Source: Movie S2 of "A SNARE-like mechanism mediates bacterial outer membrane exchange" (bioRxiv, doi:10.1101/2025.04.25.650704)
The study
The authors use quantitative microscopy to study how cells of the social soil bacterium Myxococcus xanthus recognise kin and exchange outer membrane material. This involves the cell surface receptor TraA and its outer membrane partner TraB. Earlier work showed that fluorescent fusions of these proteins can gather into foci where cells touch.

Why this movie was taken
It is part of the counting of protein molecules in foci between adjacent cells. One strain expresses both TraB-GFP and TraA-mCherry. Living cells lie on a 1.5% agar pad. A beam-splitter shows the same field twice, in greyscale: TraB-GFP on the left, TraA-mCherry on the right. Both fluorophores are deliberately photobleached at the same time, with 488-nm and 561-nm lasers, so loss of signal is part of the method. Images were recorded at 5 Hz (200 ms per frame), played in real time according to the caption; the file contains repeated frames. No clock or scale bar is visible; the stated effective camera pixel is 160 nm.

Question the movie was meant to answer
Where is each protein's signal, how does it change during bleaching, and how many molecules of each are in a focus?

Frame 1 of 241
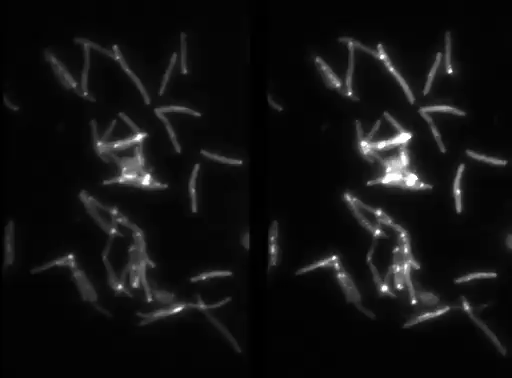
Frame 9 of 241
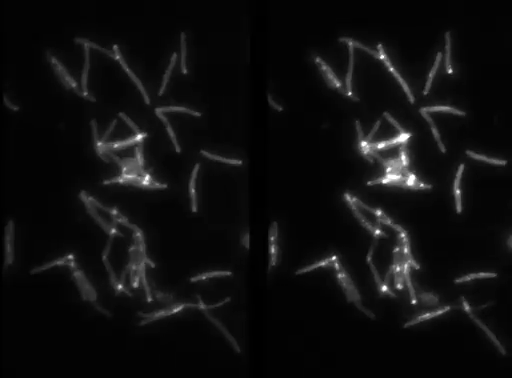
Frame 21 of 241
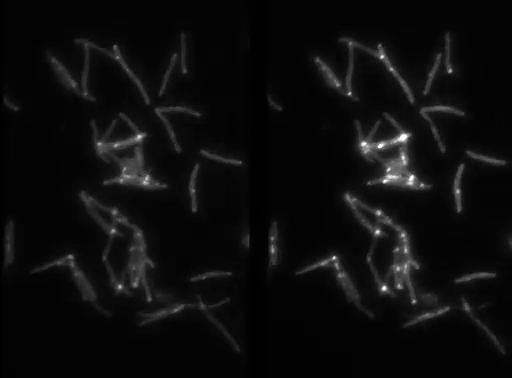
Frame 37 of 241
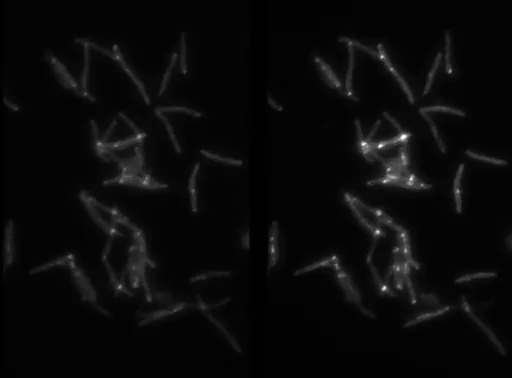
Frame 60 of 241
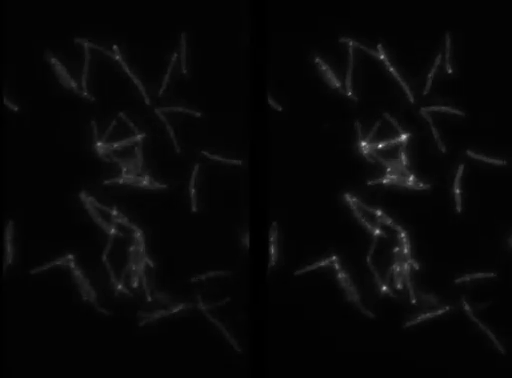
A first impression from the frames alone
Paired TraA/TraB cluster near the middle of a rod with no visible neighbour. Seen: this rod carries a compact TraA-mCherry spot with a TraB-GFP partner slightly off its mid-length. The spot stays at the same place until it sinks into the cell body late in the movie. Established: contact is thought to gather TraA/TraB, and earlier imaging found isolated cells uniform and foci lost quickly after separation. Inference: the partner may be the rod's own sister, with two nascent poles touching across a constriction, so kin receptors would engage during division. A self-aggregate, or a contact with an unlabelled neighbour or one out of focus, could look the same.

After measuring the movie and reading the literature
Receptor cluster on a bacterium without a neighbour
In one field, two of six single rods of a soil bacterium carry a fixed paired spot of kin-recognition receptor and partner with no neighbour in sight, one just off the middle and one near a tip, so contact between forming daughter cells is not shown.

Myxococcus xanthus cells recognise kin when TraA on one cell binds TraA on another; with TraB the receptors gather into spots at the contact. The first reader saw such a spot on a rod touching nothing visible and asked whether its own forming daughters were the partners.

What could not be tested comes first. There is no division marker, no binding-deficient TraA, no clean brightfield and no earlier time, and the other movies are unsuitable. The cause is therefore inferred.

What is seen: two of six single rods in one field carry a clear paired focus without a visible neighbour. On the target, TraA-mCherry and TraB-GFP peak at 0.58 and 0.57 of its length, about twice the body, above anything elsewhere on that rod or on the next isolated one. It holds its place to within about a pixel, and its colour ratio (0.52) lies within that of nine other foci (0.39-0.71). TraA contrast survives to the end, so the late 'sinking' is mostly bleaching; late GFP is too weak to judge.

The source's Fig. 3A is the same field with brightfield. No second cell crosses the rod, but the '5 µm' label lies on its right flank at the focus, and the focus is offset slightly to that side. The figure shows the focus; the text calls isolated cells uniform. So it is plotted, not discussed.

The division reading is not supported. The focus is just outside the 50 ± 5% window used for midcell. The rod is the longest of six, by little, and widest near its middle; its bend is several pixels away. The second paired focus is near a pole, although another rod lies roughly 10 px from that cell. Against my reading: signal is raised broadly around mid-length and width dips at the spot, both compatible with overlap or a shallow furrow, and resolution cannot exclude either.

Self-engagement is known: looped filaments make foci, and antibodies cluster TraA on single cells. Cells shed outer-membrane tubes and vesicles, and Tgl gathers at constrictions. I infer an ordinary adhesion cluster with an unseen partner: attached membrane, recent contact or same-cell aggregation, about 60% together. Rapid loss after separation counts against a leftover contact. Hidden neighbour about 25%, sister poles about 10%, artefact about 5%.

Deciding test: unobstructed brightfield with a division marker on sparse single-strain cells, mapping foci by position, with TraA unable to bind itself.

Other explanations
1. Hidden neighbour (about 25%), unlabelled, under the label or out of focus. For: such foci are the rule; the label masks the right flank and the spot is offset 0.5-0.7 px to that side; the rod's integrated signal is broadly raised around mid-length, about 1.3-1.4 x one quarter length, as partial overlap could give. Against: a crossing cell should stick out past the label; single doubly labelled strain, no mixing stated; no adjacent labelled body, though that test cannot see an unlabelled cell.
2. Sister poles at a constriction, the first reader's idea (about 10%). For: close to mid-cell; longest of 6 single rods (39-48.5 px); bends about 22 degrees, though 7-8 px above the spot; raised signal near mid-length could also be extra membrane; self-contact foci are known; width dips to 5.1/5.5 px at the spot. Against: 0.567-0.583 is outside, but only by 0.02-0.03, the 50 ± 5% midcell window used for Pom clusters; not clearly long; widest at mid-length (5.7 GFP, 6.1 mCherry, versus about 5.0-5.3 at one quarter). A bright point alone would give the same dip, so a shallow constriction cannot be excluded.
3. Artefact (about 5%): bleed-through, saturation, compression. Against: both channels and Fig. 3A show it, it outlasts saturation, and the two channels fade differently.

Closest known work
Nearest: PMC6626042 (opened, passages): TraA uniform in isolated cells, foci at contacts, rapid loss after separation, TraB co-clusters; foci also form where one filamentous cell touches itself, and on antibody-treated single cells. Same: clusters within one cell. Left as new: only a paired focus on 2 short single rods with no visible self-touch and no antibody.
10.1101/2025.04.25.650704, preprint version PMC12045341 (source, read by DOI): shows the spot in Fig. 3A without comment.
PMC10653833 (opened, passages): lipoprotein Tgl clusters at the constriction in 4% of cells, typically long; different protein and mechanism.
PMC7993993 (opened, passages): midcell as 50 ± 5% for Pom clusters; cell length 8.0 ± 1.8 µm; no TraA.
PMC3721248 (opened, passages): shed outer-membrane tubes and vesicles; no TraA foci.
PMC13184517 (opened, searched for foci and division): nothing relevant. PMC8651087 seen in search only.

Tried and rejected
Division furrow: looked for a separate width notch, doubled length, exact midcell position; none found. Bend as furrow: at y=183, spot at y=190-191. Selective late loss: rejected, mCherry contrast is kept. Crosstalk as sole cause: disfavoured, since one lone rod has a GFP spot (1.5 x body) with weak mCherry and another an mCherry spot (1.4-1.8 x body) with no matching GFP peak. But in band-passed data that mCherry spot (28.7) is no higher than body variation on the target (29.3), so it is weak. Length in micrometres: left in pixels, because the Fig. 3A bar (about 5 µm) and 160 nm per movie pixel (about 7.7 µm) disagree. Bleach steps not counted on compressed 8-bit video. First axis trace overextended the rod and was discarded.

